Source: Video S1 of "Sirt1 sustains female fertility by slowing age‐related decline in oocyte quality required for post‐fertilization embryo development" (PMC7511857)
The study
The authors made mice in which exon 4 of Sirt1, part of the catalytic domain of this NAD+-dependent deacetylase, is deleted only in growing oocytes (Zp3-Cre; Sirt1 f/f). They compare oocytes, embryos and fertility with those of control females (Sirt1 f/f, called OoSirt1+/+), young and aged.

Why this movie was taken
It is the young control (OoSirt1+/+), paired with a movie of a young oocyte carrying the deletion; two further movies show aged females. A single live oocyte, stripped of its surrounding cells, is filmed by confocal microscopy during maturation in culture after removal of IBMX, a drug that holds oocytes before germinal vesicle breakdown (GVBD). Red: H2B-RFP, chromosomes. Green: SiR-tubulin dye, microtubules. Grey: brightfield. One panel. The printed clock is h:min, 00:00 to 13:30; 55 frames, so about 15 min apart. In the related figure time is relative to GVBD; probably the same here, but not stated. No scale bar; the frame is 104 × 104 pixels.

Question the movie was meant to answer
How do the microtubules and chromosomes of a young control oocyte change during maturation in culture, and when?

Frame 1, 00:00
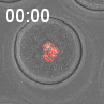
This is a fully grown mouse oocyte, held in prophase of meiosis I until IBMX is removed. IBMX keeps cAMP high and so CDK1 low; once it is washed out, CDK1 activates, the nuclear envelope breaks down and the chromosomes, seen by H2B-RFP, condense as paired bivalents. Mouse oocytes lack centrioles, so in other work many acentriolar microtubule-organizing centres, together with microtubule growth around the chromosomes, build a ball that becomes a bipolar spindle. Actin then carries that spindle to the cortex, where a very unequal division discards half the homologues in a small polar body and the egg arrests at metaphase II. This control provides the normal timing and geometry against which loss of SIRT1 activity, and age, can be judged.

Now the oocyte appears still to have its germinal vesicle. In brightfield, two small round bodies that look like nucleoli lie within the chromatin, and nucleoli disperse when the envelope breaks down. The chromatin is loose and patchy, fills a region a little over a quarter of the cell's diameter and lies at the cell centre, as expected inside a nucleus; the envelope itself is not resolved. SiR-tubulin marks only scattered specks, with no spindle. The cell is round, with no polar body visible.

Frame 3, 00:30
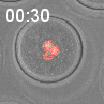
The oocyte is still holding its germinal vesicle, so its chromosomes have not yet been released into the cytoplasm. The two nucleolus-like bodies persist in the same places among the chromatin, and the H2B-RFP cluster keeps its size and central position. By 00:15 the chromatin is notched on one side, and it remains an open C with two denser lobes at 00:30. The notch lies beside the nucleolus-like bodies rather than at them, so it probably reflects uneven chromatin in the nucleus, or chromatin turning through the optical section, rather than space left by a dispersing nucleolus.

SiR-tubulin has not built up around the chromatin. Similar specks appear and vanish in the cytoplasm and even outside the cell, so some are noise.

A delay is expected: after IBMX removal, cAMP must fall and CDK1 activity must rise far enough to break the nuclear envelope. Until then, cytoplasmic microtubules have no access to the bivalents, and none are aligned here.

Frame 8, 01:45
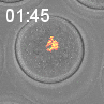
The oocyte breaks down its germinal vesicle, the first clear step of this movie, and its chromosomes condense and draw together. Both nucleolus-like bodies are still visible at 01:00 and gone at 01:15; in other work, nucleolar loss is used to time nuclear envelope breakdown (PMC10014578). In the same interval the loose H2B-RFP cluster shrinks by about 40%, reaching little more than half its former area at 01:30, and breaks into short, brighter strands and gaps as expected of condensing bivalents. GVBD therefore falls between 01:00 and 01:15, and the printed clock does not start at GVBD. Rising CDK1 and condensin probably drive the compaction, while loss of the nuclear boundary may let actin or early microtubules gather the chromosomes.

SiR-tubulin signal now overlaps more of the chromatin from 01:15. In other work, chromosomal RanGTP and acentriolar organizing centres promote microtubule growth here, so this is probably the start of the microtubule ball. But no halo extends past the chromatin, so bleed-through from brighter H2B-RFP remains possible. There is no bipolar axis or plate, and by 01:45 the cluster has moved only about a tenth of the cell's diameter off centre.

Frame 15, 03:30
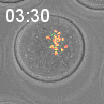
The oocyte is building its first microtubule array, and its bivalents are spreading apart with it. From 02:15 the compact H2B-RFP mass loosens and lengthens; by 02:30–03:00 its chromosomes form an open, irregular ring of separate short bodies, as expected of well-condensed bivalents. SiR-tubulin now appears in the gaps between them, faintly from 02:30 and clearly by 03:15–03:30, so bleed-through from H2B-RFP cannot explain all of it, although it may still contribute where the two overlap.

In other work, a growing microtubule ball pushes bivalents to its surface, where they form a belt before the spindle becomes bipolar. The ring fits that, with kinesins on the chromosome arms probably helping.

By 03:30 many chromosomes lie in a rough column, with a few well to either side. This could be early congression along a forming axis, or just the optical section; no poles or metaphase plate are visible. The whole group creeps outward, from about 0.09 to 0.13 of the cell's diameter off centre, before any spindle exists to be carried.

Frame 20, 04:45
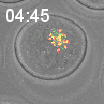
The oocyte is enlarging its microtubule array, but has not yet made a clear bipolar spindle. SiR-tubulin fills more of the gaps between chromosomes, and from 04:15 a speckled patch of it extends past most of the chromosomes at one edge of the group, persisting through 04:45. Because this patch contains little H2B-RFP, bleed-through cannot explain it. It may be a cluster of acentriolar organizing centres or an incipient pole; no matching focus is clear on the opposite side.

The bivalents keep rearranging. The widely separated outliers are drawn closer by 04:00, and the chromosomes then spread through a rounded field, so the column at 03:30 was not lasting congression. In other work on mouse oocytes, kinetochore–microtubule attachments form and are corrected repeatedly during this long prometaphase, while motors such as kinesin-5 sort microtubules into two poles. Similar turnover probably explains the shuffling here, although chromosomes moving through the optical section could contribute.

The slow outward drift continues: the group now lies about 0.16 of a cell diameter off centre, and its distance to the nearest cortex has fallen from nearly half a diameter at the start to about a third. In other work, formin-2-nucleated actin pushes the meiosis I spindle on its first, slow movement from the centre (PMC6959240); the same push may already act on this unfinished array.

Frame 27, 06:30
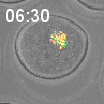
The oocyte is probably converting its microtubule ball into a bipolar spindle. The SiR-tubulin patch seen at 04:45 persists at one edge of the chromosome group, and from about 05:30 a second patch extends past the chromosomes on roughly the opposite side, remaining through 06:30. This supplies the matching focus missing earlier and suggests a short axis, although neither end is sharply focused. In other work on mouse oocytes, kinesin-5 pushes antiparallel microtubules apart while acentriolar organizing centres sort and cluster at broad poles.

The bivalents draw inward as this axis appears. Their widely scattered field at 05:00 becomes noticeably tighter by 06:00–06:30, with many in a dense central mass, as expected if they are capturing microtubules and beginning to congress. Several remain outside it, so this is still prometaphase I, not a metaphase plate. The apparent axis lies roughly parallel to the nearest cortex, and the outward drift has paused, leaving the group about a third of a diameter from it.

The oocyte itself, round at the start, is now oval, with a length about 10–15% greater than its width. Other work links deformation of mouse oocytes to low cortical tension and finds that spindle migration needs tension to fall (PMC7125192); softening of the cortex is a possible cause here, though contact with surroundings could shape it too.

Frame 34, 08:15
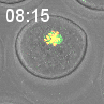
The oocyte is thickening its microtubule array and drawing its bivalents further in, but is still in prometaphase I. SiR-tubulin increasingly fills the chromosome region, and the separate chromosomes of 06:30–07:00 merge into a rounder, denser mass from 07:30. This would fit more microtubules capturing kinetochores, with congression outpacing the scattering seen earlier, though bleed-through could inflate the overlap. Several bivalents still project from the edge, so there is no metaphase plate.

By 08:00–08:15 a broad SiR-tubulin cap, nearly free of H2B-RFP, covers one side of the mass. The patch on the opposite side, visible until about 07:30, has dwindled to a few small spots. My bipolar axis at 06:30 was therefore premature: the array may be one-sided or still sorting its organizing centres, or one pole may be tilted out of the optical section.

From about 07:00 the whole group begins to move steadily, covering nearly a tenth of the cell's diameter by 08:15. It travels parallel to the nearest cortex, so its distance from that cortex hardly changes, and the SiR-tubulin cap trails behind. This is probably the start of directed migration, before a plate has formed.

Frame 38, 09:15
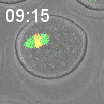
The oocyte has completed a bipolar metaphase I spindle and is carrying it quickly toward the cortex. At 08:45 SiR-tubulin extends past the chromosomes on the side opposite the earlier cap. By 09:00 the two halves form a barrel, lengthened from about 0.29 to 0.36 of a cell diameter, and the bivalents are squeezed into a band with a few stragglers; by 09:15 they form a narrow plate across the axis. Balanced pulling on paired homologues probably holds them there, though a tilted spindle turning into the optical section could make the change look more abrupt.

The drift that began about 07:00 now accelerates: the chromosomes move roughly 0.02, 0.04, 0.06 and then 0.11 of a cell diameter in successive intervals. The spindle travels pole first, along its own axis rather than toward the cortex that was closest at 08:15, and by 09:15 its leading end is only about an eighth of a diameter from the cortex. In other work, migration has two phases: slow pushing by formin-2-nucleated actin, then a fast phase in which chromatin near the cortex activates Arp2/3 and cytoplasmic streaming (PMC6959240). The acceleration fits that, but actin is unlabelled here. The homologues have not separated.

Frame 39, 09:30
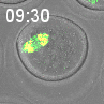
The oocyte has entered anaphase I: its paired homologues have come apart within one 15-minute interval. The single H2B-RFP plate is now two sets of similar size, their centres about a quarter of the cell's diameter apart, with SiR-tubulin spanning the midzone. The spindle has lengthened only modestly, and the microtubule-rich half-spindles seen outside the plate at 09:15 are now almost filled by chromosomes. The homologues have therefore mainly moved poleward (anaphase A). In other work, satisfied attachments release APC/C, which destroys securin and cyclin B1, and separase then cleaves arm cohesin, while shugoshin keeps sister centromeres joined. No lagging chromosomes are resolved.

The outer set lies close to the cortex, positioned for a small polar body, but no bulge or furrow is visible. The axis tilts slightly and the inner end barely moves.

So quick an anaphase suggests the spindle was functionally bipolar before 09:00, perhaps tilted out of the section, so I probably dated its completion too late.

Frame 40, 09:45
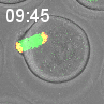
The oocyte is in late anaphase I and has begun extruding its first polar body. The homologue sets now lie about 0.4 of a cell diameter apart, up from about a quarter, and SiR-tubulin fills a dense barrel between them. The whole spindle lengthens much less, from about 0.44 to 0.49 of a diameter, so most of this separation is still movement to the poles: each set is now a flat plate at the very end of its half-spindle. Anaphase B probably adds the rest. In other work, antiparallel midzone microtubules are bundled by PRC1 and slid apart by kinesins; similar bundling probably explains the stronger midzone signal here.

The advance is lopsided: the inner set barely moves, while the outer set is carried beyond the main outline of the oocyte, and the main cell body shifts away from the protrusion. In other work on mouse oocytes, falling CDK1 activity triggers formin-dependent cytoplasmic actin that drives the spindle into the cortex after anaphase onset, making it protrude (PMC6168559). A similar push fits the protrusion here better than the small elongation alone, though actin is unlabelled.

The cortex bends inward on both sides of the protrusion, but the barrel keeps its full width through it, so the furrow has not yet squeezed the spindle. Both sets are compact, and no laggards are resolved.

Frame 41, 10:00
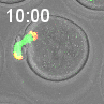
The oocyte is in telophase I, and its cytokinetic furrow is squeezing the spindle midzone. SiR-tubulin narrows at the neck to about half its earlier barrel width, as expected if an actomyosin ring is bundling the antiparallel microtubules into a midbody. The bundle remains continuous, so abscission has not occurred.

The polar body now appears as a small, elongated compartment beside the oocyte, and the spindle bends sharply where it enters it. The chromosome sets are no farther apart in a straight line, and the path along the bent spindle is only slightly longer. The zona pellucida probably deflects the outer set sideways along the oocyte surface; torque from an uneven furrow could contribute.

The inner set, nearly stationary until 09:45, moves outward by about a sixth of the cell's diameter. Because the spindle hardly lengthens while its polar-body arm grows and its egg arm shrinks, the spindle has slid outward through the neck. In other work, the whole anaphase spindle travels about 12% of the oocyte's diameter toward the protrusion, driven by cytoplasmic actin (PMC6168559). A similar push, or pulling at the neck, would leave the egg's chromosomes near the cortex for meiosis II. Both sets stay compact, with no laggards resolved.

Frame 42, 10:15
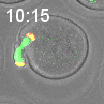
The oocyte remains in telophase I, pressing the spindle midzone into a tighter waist while its polar body slides along the egg surface. SiR-tubulin is narrowest and dense at the neck and flares toward each chromosome set, as expected of a forming midbody. The bundle is still continuous, so abscission has not occurred.

The polar body keeps roughly the same length but shifts by about a tenth of a cell diameter. Egg cortex beside the neck swells into the space it vacates, perhaps as cortical tension relaxes or cytoplasm is pushed there. With this shift the spindle bend opens, and the homologue sets move from about 0.4 to 0.45 of a cell diameter apart. Most of the lengthening is in the polar-body half, so some anaphase B sliding probably continues.

The inner set shifts only slightly outward and comes little closer to the neck, so its inward draw at 10:00 has slowed. Its ragged chromosomes tighten into a compact bar, with no laggards resolved.

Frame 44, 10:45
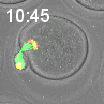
The oocyte is nearing the end of cytokinesis I: its furrow has tightened the SiR-tubulin waist to about three-quarters of its 10:15 width, almost all of it after 10:30. The midzone is now a thin stalk between two fans of microtubules, as expected of a maturing midbody. It is still continuous, so abscission is not evident.

The polar body rounds up from a sausage into a small pear with its own outline, probably as cortical tension acts on a nearly closed compartment. Its homologues gather from a flat bar into a round clump. The neck keeps sliding along the egg surface, swinging the inner half-spindle with it, so the egg's chromosomes move by over a tenth of the cell's diameter. The path between the two sets is now slightly shorter than at 10:15, so the anaphase B sliding I suspected then has largely stopped.

The egg's set instead broadens into an arc that curves around its microtubules and still looks condensed. In other work, CDK1 activity rises again without interphase, letting these chromosomes enter meiosis II directly. No meiosis II spindle is visible yet.

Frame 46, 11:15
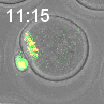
The egg is dismantling its telophase I spindle and has begun prometaphase II without any visible return to interphase. By 11:00 the dense midzone stalk is a faint, broken strand and the microtubule fan inside the egg has mostly gone; by 11:15 only small SiR-tubulin spots remain at the neck. The microtubule bridge has therefore disassembled, but a thin membrane link could persist, so abscission is not proven.

The egg's chromosomes spread from an arc about a fifth of the cell's diameter long to nearly 0.4, mostly by 11:00, and stay separate and condensed. SiR-tubulin now lies among and beyond them in an elongated array roughly parallel to the nearby cortex. Rising CDK1 and chromatin-driven nucleation probably build this early meiosis II spindle, whose extension and motors would scatter the chromosomes along it. No plate or focused poles are visible.

The polar body rounds up and keeps dense microtubules; its chromatin moves from its far end toward its centre, probably as half-spindle forces relax.

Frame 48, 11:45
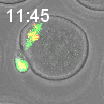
The egg has built a bipolar meiosis II spindle and is gathering its chromosomes at the equator. At 11:30 the scattered chromosomes draw toward mid-spindle, leaving stragglers near both ends. By 11:45 most form a dense band between two tapering, SiR-tubulin-rich half-spindles, and only a small group remains near the pole farther from the polar body. Sister kinetochores are probably capturing opposite poles, with chromosome motors aiding congression, so this is late prometaphase II rather than full metaphase. Bipolarity took about an hour after telophase, against many hours in meiosis I, probably because CDK1 rebounded and spindle material was already assembled.

The spindle, nearly constant in length, swings through about 50° and shifts about 0.15 of a cell diameter along the cortex, away from the polar body. The polar body stays put, so the spindle moves within the egg. It remains roughly parallel to the nearest cortex, probably held there by actin. The polar body keeps its microtubules, and a small SiR-tubulin spot at the neck may be midbody remnant.

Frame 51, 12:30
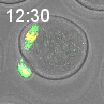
The egg has completed congression in meiosis II and now holds a compact, bipolar metaphase II spindle. The small group left near one pole at 11:45 has joined the equatorial band by 12:00, and the band then stays between two SiR-tubulin-rich half-spindles, with one chromosome protruding at its inner edge at 12:30. The spindle shortens slightly, from about 0.43 to 0.38 of a cell diameter, already by 12:00, and then holds that length; its tapered ends become blunter, probably as microtubule sliding and depolymerization balance, though slight tilt could contribute. It stays near the cortex with little rotation. No sister separation is seen, consistent with Emi2 restraining APC/C, although half an hour is too short to establish arrest.

The polar body slides about a tenth of a cell diameter farther along the egg, mostly after 12:15, and becomes teardrop-shaped. Its chromatin contracts toward the end away from the old neck. The neck's SiR-tubulin spot seems to travel with it, making abscission more likely, though a thin tether could remain.

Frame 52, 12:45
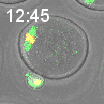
The egg holds its metaphase II spindle steady while its polar body comes loose from its birthplace. The polar body slides nearly a quarter of a cell diameter farther along the egg in this one interval, much faster than before, while the spindle barely moves. Rotation of the whole egg would have carried the spindle along, so the polar body is moving over the egg surface, probably pushed through the perivitelline space by pressure between egg and zona. Its SiR-tubulin spot, likely midbody remnant, now trails as a small tip on the side facing the old neck. This strengthens the case for abscission, though a stretched membrane tether could be too thin to see. The polar body also becomes nearly circular, and its outline encloses roughly a seventh more area than at 12:30. Cortical tension alone could round it, but the larger outline suggests that it is also swelling, unless it has simply turned in the section.

In the egg, the chromosome that protruded at 12:30 is back within a tidier equatorial band, suggesting balanced kinetochore forces. The sisters have not separated.

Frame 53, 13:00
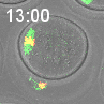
The first polar body has probably burst, while the egg stays intact in metaphase II. Within one interval its clear outline vanishes and most of its SiR-tubulin is lost, leaving a few spots and a thin beaded strand leading to the old midbody remnant. Membrane rupture would explain this: calcium from the medium would enter and depolymerize most microtubules, while the tightly bundled midbody resists. The chromatin persists as a spiky clump of similar size, about a tenth of a cell diameter farther along the egg. A shift out of focus could hide the outline, but the still-sharp chromatin and strand make that less likely. The enlarged, rounded outline at 12:45 fits swelling before rupture.

The egg's unchanged outline suggests that the bridge had already sealed, further supporting abscission. Its spindle slides slightly along the cortex and keeps both half-spindles; the equatorial band looks a little more ragged, but the sisters have not separated.

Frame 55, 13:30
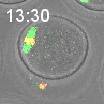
The egg is holding at metaphase II, with its spindle steady and its sister chromatids still together. The band has now lasted about 1.5 hours since 12:00, a better case for Emi2-dependent arrest than the half hour I had at 12:30, though still short. SiR-tubulin fills both half-spindles more evenly and the ragged band tightens slightly, as expected of balanced kinetochore pulling while microtubules turn over. The spindle keeps its length and tilts by only about 10°, still following the nearby cortex, where actin probably anchors it.

The burst polar body loses almost all its remaining microtubules by 13:15, including the beaded strand and most of the midbody remnant, so that bundle resisted only briefly. Its chromatin clump neither moves nor disperses, which supports rupture over a focus shift. The SiR-tubulin overlap there probably includes bleed-through or trapped dye. The egg's intact outline and spindle show that it survives its polar body's loss.

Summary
A mouse oocyte divides its chromosomes without centrioles. Microtubules grow around condensed bivalents and are sorted into a spindle, which moves to the cortex so that half the homologues can be discarded in a small polar body. Here the oocyte keeps nucleolus-like bodies and loose chromatin until 01:00; both change by 01:15, when the bodies vanish and the chromatin compacts, so GVBD falls between these frames. SiR-tubulin is clear among the chromosomes by 03:15–03:30, and the bivalents keep rearranging for hours while the array thickens and creeps off centre. A bipolar barrel appears by 09:00 and a plate by 09:15, as the spindle speeds toward the cortex. Homologues separate by 09:30, the polar body starts to emerge at 09:45, the spindle slides partly into it, and the furrow pinches the midzone until the microtubule bridge is gone by 11:15. The egg's chromosomes stay condensed, enter meiosis II directly, and form a bipolar spindle by 11:45 and a metaphase II plate by 12:00. The plate holds beside the cortex to 13:30, probably by Emi2-dependent arrest. The polar body probably bursts around 13:00.

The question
The movie answers it clearly for most of the sequence. GVBD (01:00–01:15), bipolar metaphase I (09:00–09:15), anaphase I (09:30), polar body extrusion (09:45–10:45), spindle disassembly and meiosis II entry (11:00–11:15), and metaphase II (12:00–13:30) are each resolved to about 15 minutes. Anaphase I thus comes a little over 8 hours after GVBD. GVBD rests on loss of the nucleolus-like bodies together with compaction, since no envelope is resolved; the paper's three companion movies show the same pair of changes by about 01:30–01:45, so the printed clock does not start at GVBD. The first microtubules are uncertain before 02:30 because of noise and bleed-through, and bipolarity in meiosis I could predate 09:00 if the spindle was tilted. No lagging chromosomes are resolved, but aneuploidy cannot be scored. One control oocyte cannot show what SIRT1 or age changes.

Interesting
1. A clear bipolar spindle takes about seven and a half hours from GVBD in meiosis I but only about an hour after telophase in meiosis II. Other control mouse oocytes were still intermediate at 4 hours and bipolar at 8 hours after GVBD (PMC4418673). Existing microtubules, sorted organizing centres or a rapid CDK1 rebound could explain the difference, which is large even if an earlier, tilted spindle was missed; the cause is a guess. Test: image organizing centres alongside a CDK1 sensor.

2. Chromosomes and spindle travel in stages: a slow move off centre between about 01:30 and 05:15, a pause, then motion from about 07:00 that accelerates, with a little over half of that later path in the last 30 minutes before the 09:15 plate. The final run follows the spindle's own axis rather than heading for the cortex nearest at 08:15. A slow formin-2 push followed by fast Arp2/3-dependent streaming, known from other work (PMC6959240), could explain the change of speed, and pole orientation may choose the direction. I am fairly sure of the timing, less of the path, since tilt could distort it. Test: three-dimensional imaging with an actin probe, and formin-2 and Arp2/3 inhibition.

3. The polar body slides along the egg, rounds and slightly enlarges, then loses its outline and microtubules while its chromatin persists. Rupture after abscission is likely; the cause could be zona pressure, osmotic swelling, or stress from light or dye. The polar bodies in the companion movies are still present and microtubule-rich at the end, so rupture is not inevitable under this imaging. Test: membrane and viability dyes, lower light, and unlabelled controls.

